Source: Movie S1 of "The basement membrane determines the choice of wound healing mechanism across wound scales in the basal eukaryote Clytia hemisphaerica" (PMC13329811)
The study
The authors make wounds of different types and sizes in the single layer of large, flat epithelial cells (about 50 µm across according to the paper) on top of the transparent medusa bell, and film how the cells respond in live animals.

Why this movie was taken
It is part of the basic description of micro-wounds, made by pressing gently on the medusa with a cover slip. These gaps lie either between neighbouring cells or inside a single cell, passing right through it and exposing the basement membrane below. This is the example with little debris in the gaps. No inhibitor is mentioned. Single panel, live DIC (transmitted light), no fluorescent marker; grey relief shows edges and surface texture. One image every 5 s, 25 frames, so about 2 min. No clock is printed; the exact delay after wounding is not stated for this movie. A scale bar is drawn without a number (50 µm in the related figure; not confirmed here).

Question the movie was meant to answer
What happens at the edges and in the gaps of micro-wounds between and within cells over the first minutes, and do the two types behave alike?

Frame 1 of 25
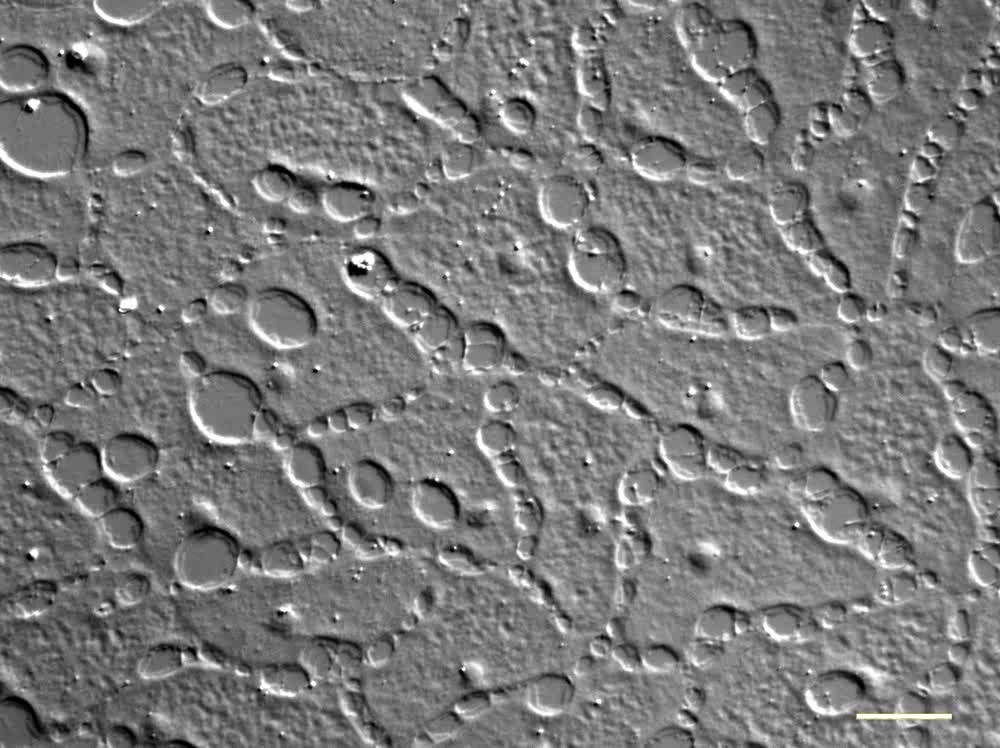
The exumbrella of Clytia is covered by a single sheet of broad, very flat epithelial cells, attached to one another at their margins and resting on a basement membrane over the transparent jelly (mesoglea). With no second layer beneath, any hole exposes the basement membrane, so the cells must restore cover themselves. In larger wounds of this epithelium, earlier work showed that marginal cells crawl in with lamellipodia, and that a contractile actin cable can also help. This movie asks what cells do around gaps small enough to lie between two neighbours or within one cell.

The sheet is already perforated but still holds together. Chains of gaps outline many cells, and thin bridges between adjacent gaps suggest that neighbours stay attached at intervals along partly separated borders. A few isolated round openings, such as the pair lying side by side within one cell territory, are probably holes through single cells. The gap floors are smooth, as expected of bare basement membrane, whereas the cell surfaces are granular; low central bulges are probably nuclei. The rounded rims suggest tension in the surrounding cell edge. Faint lines inside some gaps could be early lamellipodia or remaining strands; one frame cannot show whether they are advancing.

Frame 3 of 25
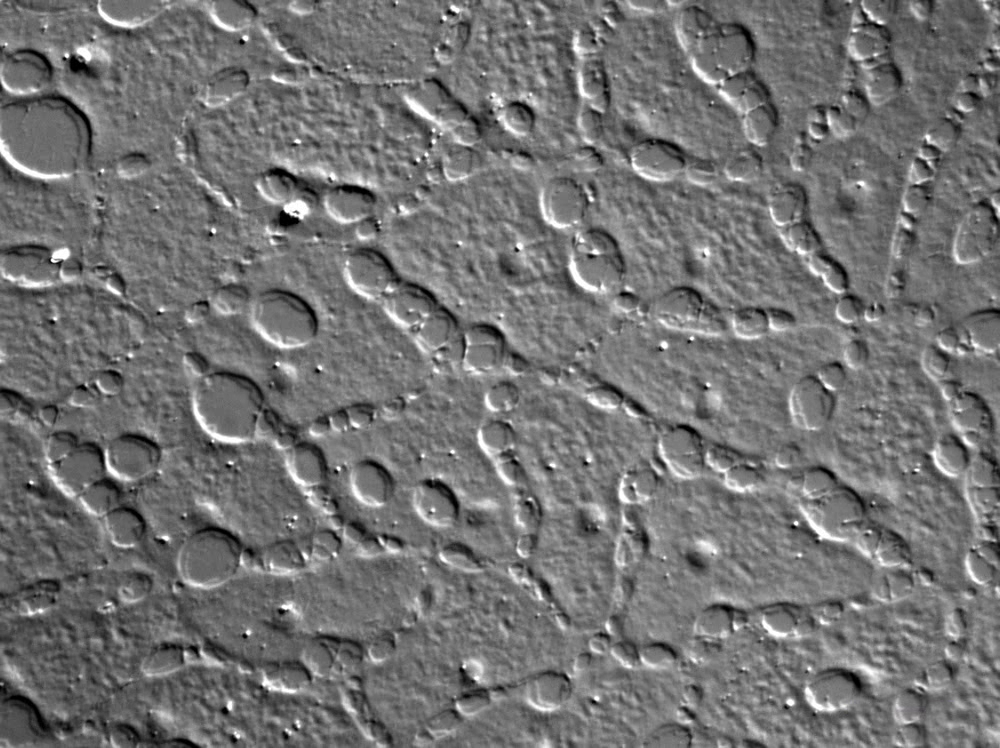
Over these 10 s the epithelium stays open and tethered. The bridges between neighbouring cells persist and no large gap closes. The thick rims of the larger gaps narrow by only 3–4%, in holes between cells and holes within one cell alike, which argues against a fast, large contraction but not against a slow one.

The second contours inside several rims, in the isolated oval gap, the large upper-left hole, the round hole at the lower left and both holes of the pair, were already there in the first frame. They are probably the fronts of thin lamellae that started to spread over the exposed basement membrane before filming began. They advance very little now, so most of the floor is still bare. In cells generally, actin assembly drives such sheets, but DIC does not show actin, and a second contour could also be just the lower edge of a sloping cell margin. Continued advance must decide.

The debris clumps drift across cells and gaps alike, so they are loose above the sheet and not part of the repair.

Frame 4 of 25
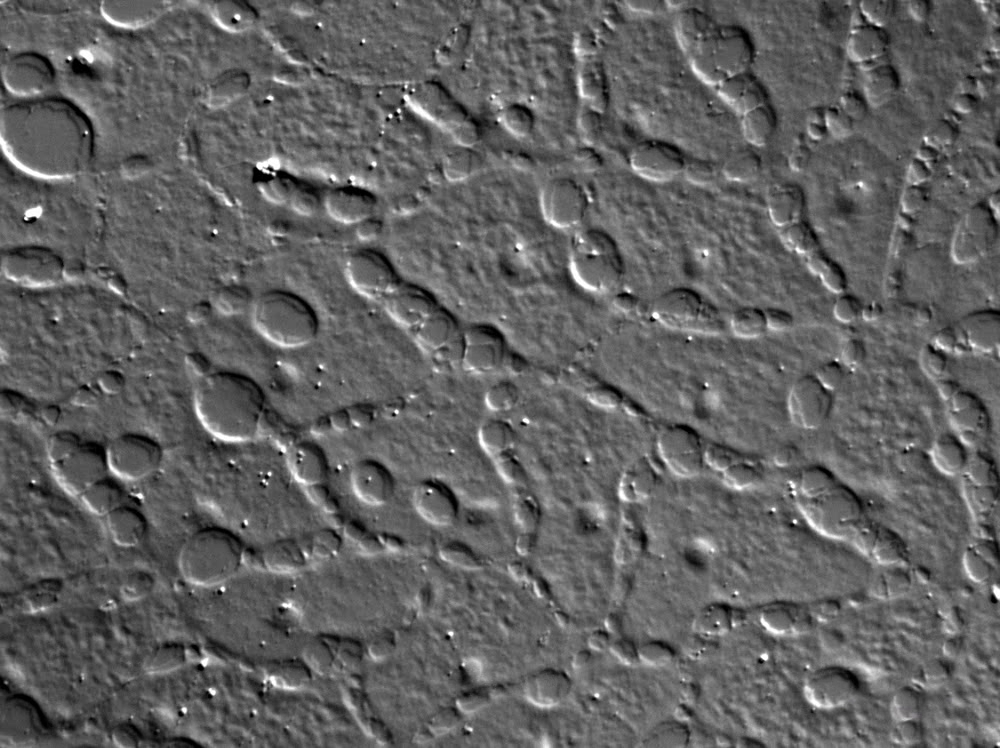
The cells around the gaps keep thin, uneven fronts over the exposed floor, and their thicker edges are creeping inward too. In the isolated oval gap above the large teardrop-shaped one, the wavy inner contour and the thick rim outside it have both edged in since the start; the rim is roughly 7% narrower than 15 s ago, and the strip between the two contours has hardly widened. So spreading has not yet clearly outpaced the movement of the cell edge. The wavy outline still fits local protrusion, with each stretch of margin going at its own pace. The rim's slow advance could be contraction, cytoplasm moving forward behind the front, or a stretched sheet relaxing after the press. The teardrop gap shows the same faint inner line along one side of its rim.

The thin strand crossing one end of the teardrop gap stays straight, suggesting that it is under tension and still links the cell edges. Most bare floor remains exposed. The paired holes within one cell have inner contours as well, with no definite advance, so a difference between gap types is still unproven.

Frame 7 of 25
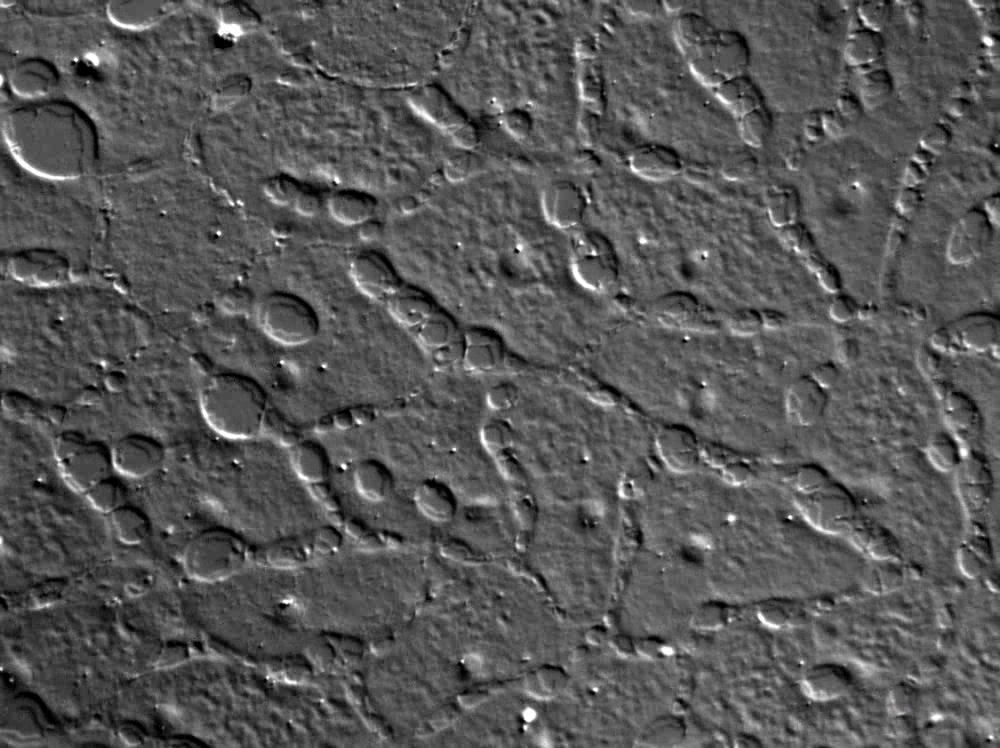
Margins around many gaps are now spreading ragged, thin lamellae over the exposed basement membrane. In the large hole at the upper left, the jagged inner contour has moved farther in from its rim than 15 s ago. The oval gap's scalloped front now stands clear of the rim almost all the way round, and the teardrop and the round hole at the lower left have irregular inner borders. The focus also sharpened in this frame, so part of the gain in crispness is optical, but it cannot move a front inward.

The right-hand hole of the pair within one cell shows the same: its faint inner contour has pulled away from the rim. This is the first good sign that a cell can extend lamellae from an internal edge, much as neighbours do across a gap between them.

The thick rims are moving as well. Since the start they have narrowed by about 10–14% around the large gaps and 18% around the paired holes. Crawling, probably driven by actin assembly, and a slower inward movement of the cell edge therefore run side by side. The teardrop's strand still spans it, and the larger gaps remain mostly uncovered.

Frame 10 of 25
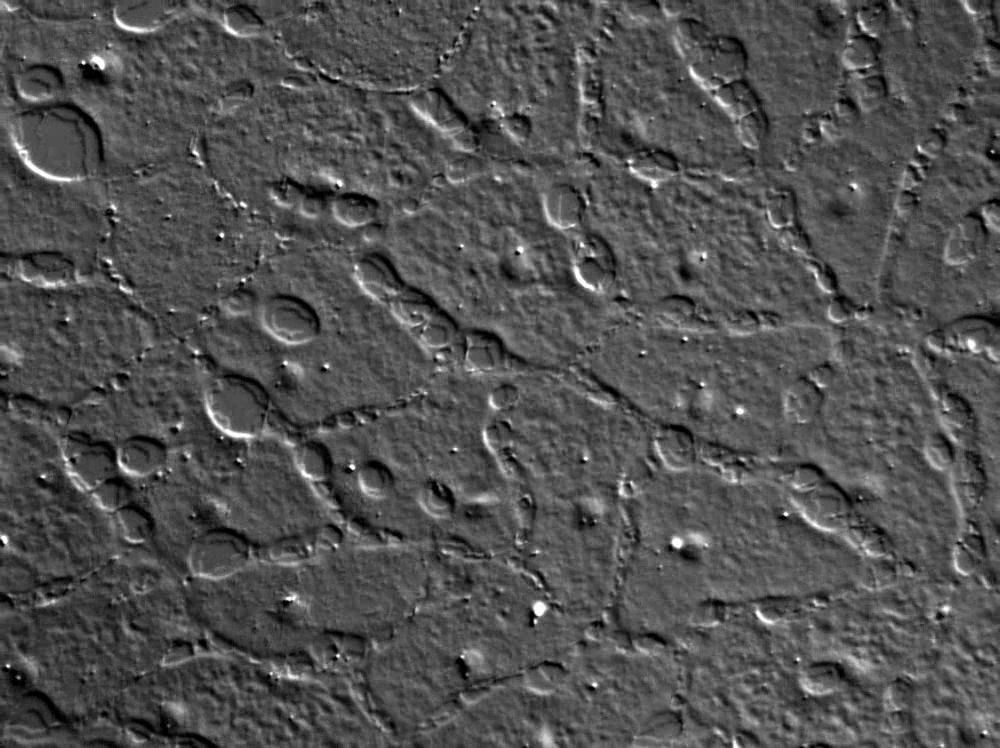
A cell is now closing a hole through its own body by spreading across the bare patch. In the right-hand hole of the pair, the internal front has moved well inward over 15 s, leaving a narrow, dark-edged opening where a broad floor lay. The older rim is still traceable outside it and has narrowed much less than the opening, by about a quarter since the start, so a thin lamella did most of the covering. This confirms that an internal wound edge can become protrusive. In its partner a front has also left the rim, but it has farther to go, so holes in one cell need not keep exactly the same pace.

The large upper-left hole and the isolated oval gap have fronts farther inside their rims, and in the oval the front is now a nearly complete ring. The teardrop gap lags, with only small ragged patches and a rounded lobe along its margin, and its strand is intact. Such uneven fronts favour crawling, probably driven by local actin assembly. The rims keep narrowing around all of these gaps, so a slower inward pull or flow of the cell edge accompanies the crawling; DIC cannot say which.

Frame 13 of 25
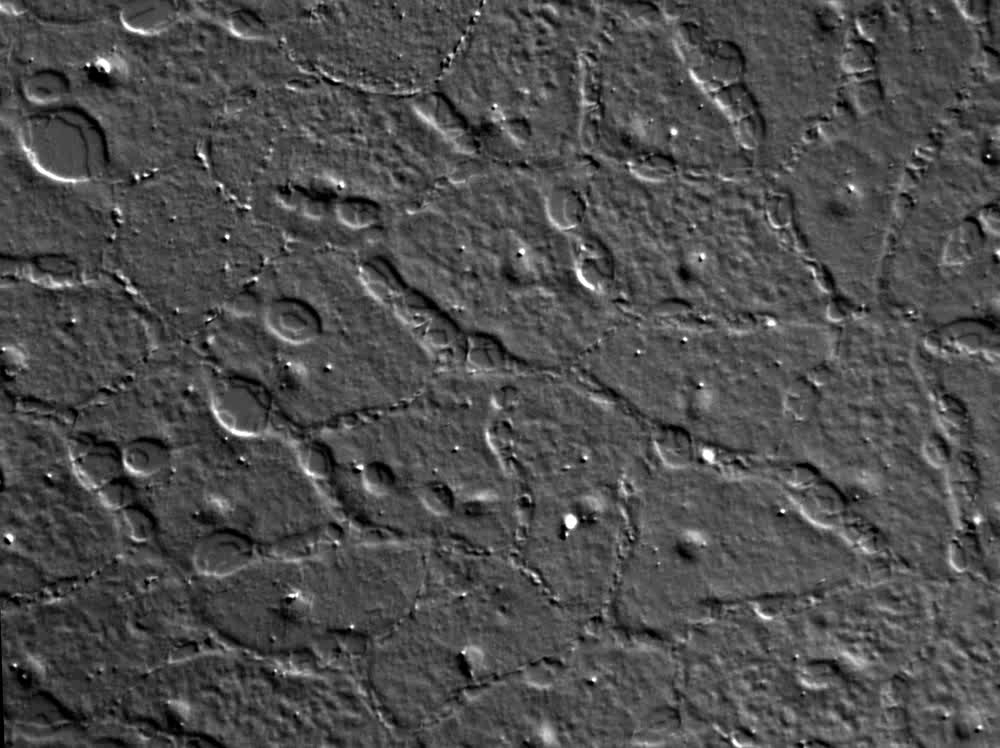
Lamellae are converging across the bare basement membrane, shrinking the openings faster than the surrounding cell edges move. In the isolated oval gap, the inner contour now encloses only a small opening, while the thick rim outside it is about a quarter narrower than at the start. This gap lies away from visible cell borders, so it is probably another hole through one cell. In the smaller round hole near the left-hand chain of gaps, the front has advanced mainly from one side and now outlines a small ring close to the opposite rim, so closure need not be centred.

In the pair, the right-hand hole is reduced to a narrow, dark-edged remnant, and its partner's front has nearly caught up. Both of their rims have narrowed by about a third. The large upper-left hole keeps much of its floor bare. The teardrop still lags, with a rounded lobe growing from its margin and its strand intact.

Several small gaps along cell borders are fainter, probably because spreading cells have covered them, although softer focus may contribute. Both gap types therefore combine lamellar spreading with slower inward movement of the thick edge, and gap size probably influences when closure finishes.

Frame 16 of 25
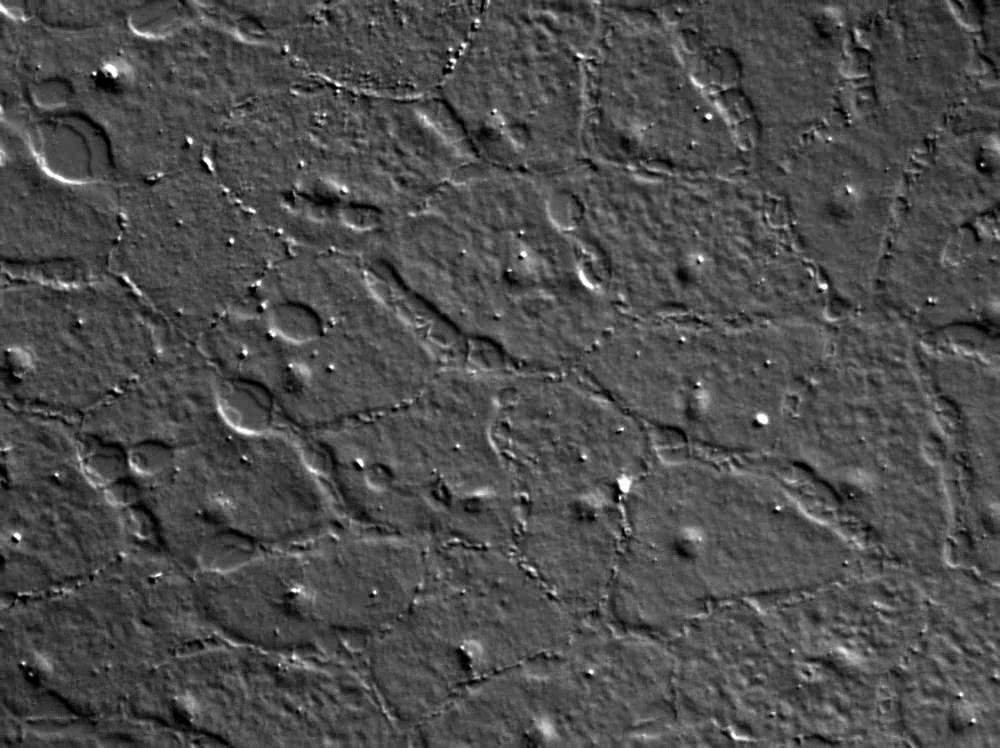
The cell around the isolated oval gap has now apparently finished covering its own hole. Its inner opening shrank to a tiny spot over about 10 s and then vanished by this frame, while the thick oval rim outside narrowed by only about a tenth. This is the clearest evidence yet that a thin lamella does the covering: a purse-string at the thick edge would have needed to bring the rim itself to the centre. The remaining oval is therefore probably a shallow step between thick cell body and new lamella, not an open wound. When the fronts met, the cell's membrane may have fused with itself, but DIC cannot show that.

The paired holes have also been crossed. In each, the fronts met about 10 s ago, and the relief at the meeting point has since reversed, from a pit to a raised spot like those over the nuclei, as if the new lamella is being puckered. Their rims go on shrinking together, so contraction probably follows contact. The round hole beside the left-hand chain has a smaller inner ring. A border gap at the lower end of that chain has become irregular and partly filled. The teardrop and large upper-left hole remain open.

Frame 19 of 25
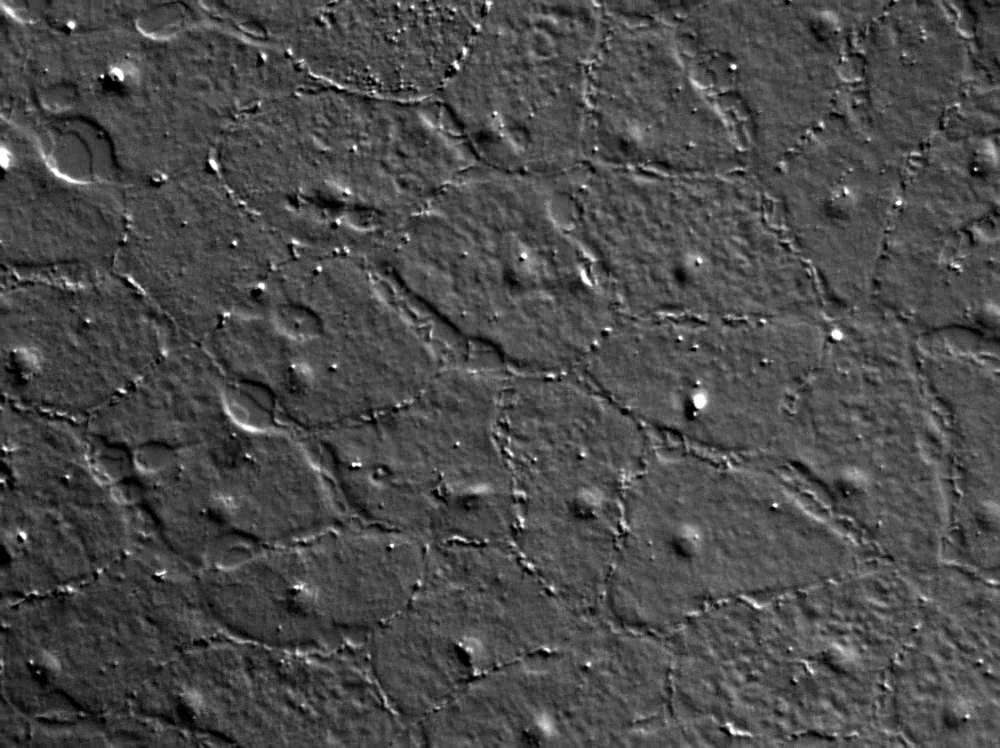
After the holes through single cells are covered, the cells draw the repaired patch together. Around the isolated oval gap, the outer rim has softened and narrowed by about an eighth in 15 s, and a small spot has appeared at its centre. The spot is shaded like the raised nuclei, opposite to the open holes, so it is probably a pucker where the fronts met and not a pore. In larger wounds of this epithelium, lamellae that meet are followed at once by puckering and a myosin II-dependent contraction [PMC5735930]. The same sequence is likely here, although cytoplasm filling the thin lamella could also soften the step.

In the pair, both old rims are down to about half their first width. The left-hand one is a tiny ring around a raised centre, and the right-hand one holds a raised knot.

Neighbouring cells close their gaps on a similar timescale. Along the central border, the crescent-shaped gap has collapsed to a narrow fold and the rounder one above it has become narrower and fainter. In the teardrop, fronts from opposite sides are approaching each other; it and the large upper-left hole still have bare floor, consistent with greater distances to cover.

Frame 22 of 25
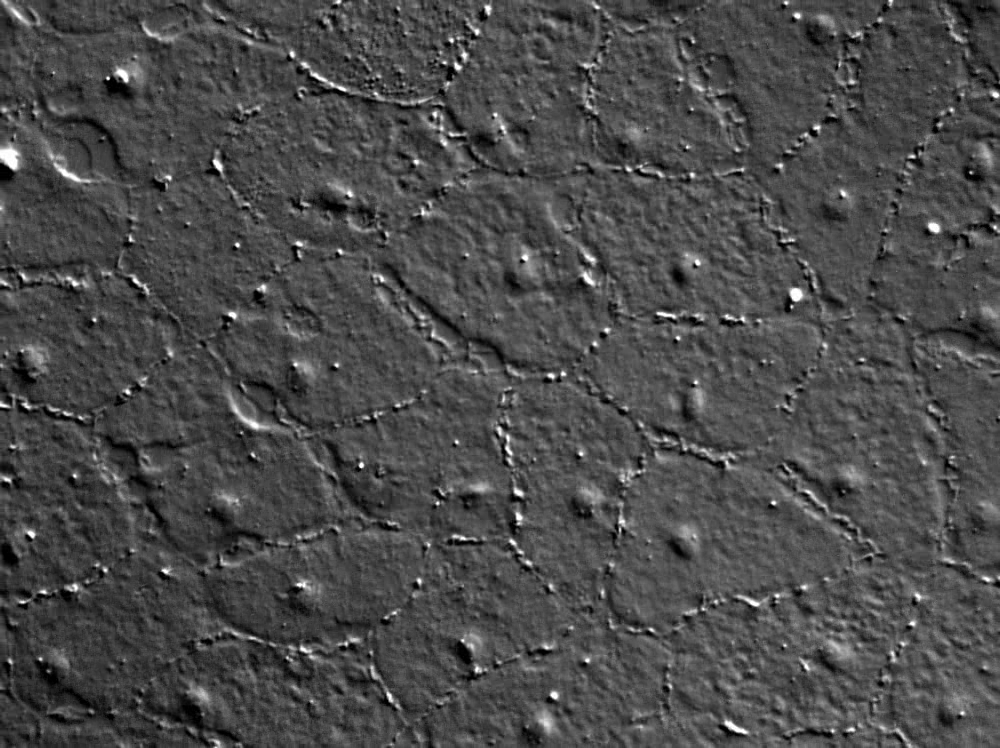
Both kinds of micro-wound are now finishing closure, and the cells are gathering in the repaired patches. Around the isolated oval gap, the thick rim has narrowed by almost a fifth in 15 s, its fastest change so far, and the enclosed lamella has turned into a faint, roughened patch in which the central pucker is lost. Contraction that crumples the thin lamella explains both the shrinking rim and the rough texture; cytoplasm flowing in may help to erase the step. In the pair, the left-hand ring is no longer distinct and only a small raised knot remains, though DIC cannot prove membrane sealing.

In the round hole beside the left-hand chain, the front has reached the opposite rim, leaving a small raised spot there while much of the old rim persists as a step. The border gap at the chain's lower end has become little more than a seam. Neighbouring cells therefore close small gaps on much the same schedule as single cells do.

The large upper-left hole is still partly bare; its inner front keeps advancing at about twice the speed of the rim behind it, which is also moving in. In the teardrop, the lamellae from opposite sides are just meeting, with a little floor still bare near its strand end.

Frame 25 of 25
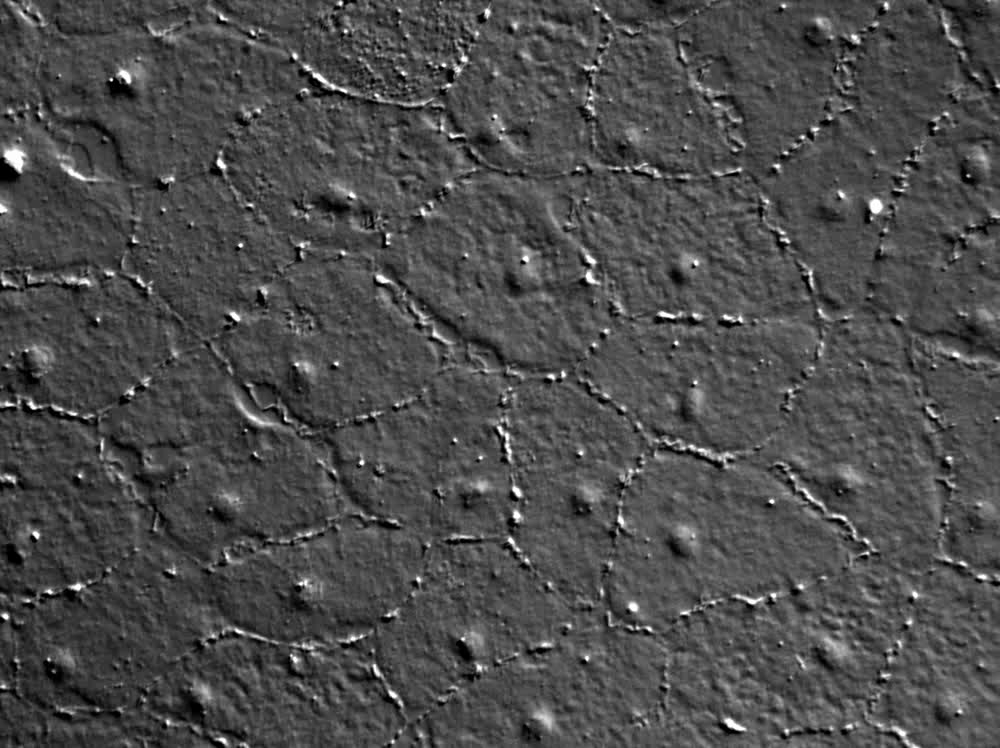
Within about two minutes, the epithelium has restored cover over most of its micro-wounds, and few openings remain. In the teardrop gap, lamellae from the opposing cells have met: a raised, angular seam has formed where their fronts touched over the last 10–15 s, running from one border to the other. The curved steps on either side are the old cell edges, now only half as far apart as at the start. The large upper-left hole has a narrower inner opening and a fading step, but it is still partly bare.

Along the left-hand chain, the cell border has become a sharper, beaded line, perhaps ruffles or folds where the fronts met, though focus also sharpened. The former isolated oval hole persists only as a smaller, roughened patch, with no sign of reopening. The nuclei of cells across the field lie about 6–8% closer together than at the start, so the sheet as a whole has drawn in, by contraction or by relaxing from a stretched state.

Both wound types therefore behave much alike: thin fronts cover the floor first, the thick edges draw in more slowly and continue after contact, and larger gaps generally finish later. DIC cannot show whether membranes fused or junctions re-formed.

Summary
Clytia's exumbrella is one layer of flat epithelial cells, so cells next to a breach must cover the exposed basement membrane themselves. At the start, rounded gaps separate neighbours along their borders, while bridges hold the sheet together; a few holes pierce single cells. Faint inner contours already lie inside many rims in the first frame, so spreading probably began before filming. By 30 s (frame 7) ragged fronts, probably actin-driven lamellae, had pulled clear of the rims. The thick rims drew in too, more slowly but from the start, by about 17–34% at 60 s (frame 13). In the paired holes the fronts met at about 65 s, and in the isolated oval at about 75 s (frame 16). Raised puckers then formed at the meeting points, and the oval's rim shrank faster, to 40% of its first width by 120 s, leaving a rough patch. In the teardrop gap, opposing lamellae met at about 105–110 s and left a raised seam. By 120 s beaded seams replaced most gap chains, the large upper-left hole was still partly open, and nuclei across the field were 6–8% closer together. Membrane fusion and junction repair were not visible.

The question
This movie answers it largely. In both gap types thin, irregular fronts spread over the basement membrane while the thick edges drew in, and most small gaps were covered within two minutes of filming. The isolated oval and the pair show this best within cells (frames 7–22); the teardrop and gap chains show it between cells (frames 1, 13, 19–25). The final borders place the oval and the paired holes inside cells. The two types therefore look alike in mode and approximate timing, with larger gaps generally slower. Spreading does most of the first covering, and contraction probably contributes, mainly after fronts meet. The study's other movies support this split: with blebbistatin, fronts still met within about a minute, but three measured rims narrowed by only 20–30% in two minutes, against 60% for the oval here; with cytochalasin B, holes closed more slowly, mostly by their edges drawing in. DIC in this movie cannot identify actin or show membrane sealing, few holes are certainly within cells, and the delay after wounding is unknown.

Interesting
First, covering was followed by a second step. In the oval, the rim narrowed fastest only after the opening had gone, and puckers rose where fronts had met (frames 17–22). Larger wounds of this epithelium show the same order, contact and then myosin II-dependent contraction [PMC5735930]; here it seems to happen inside one cell as well. I am confident of the order, less so of the cause; live F-actin and myosin reporters, with and without blebbistatin, would test whether contact triggers it.

Second, closed borders became beaded seams (frames 19–25). Beads could be ruffles, overlaps, or contacts kept at the former bridges. The pattern is clear, its meaning uncertain, and focus affects its contrast. Tracking bridges into beads with membrane and junction markers would discriminate.

Third, one cell at the top, bounded by a smooth arc, became much more granular than its neighbours, first along its border (about frames 10–16) and then more widely (frames 19–25). It may be accumulating vesicles or be injured, or the debris-like grains may lie on its surface. I am confident of the texture change but not its cause. Calcium imaging, a membrane-impermeant dye, and focal stacks would help, with longer filming to see whether it recovers.

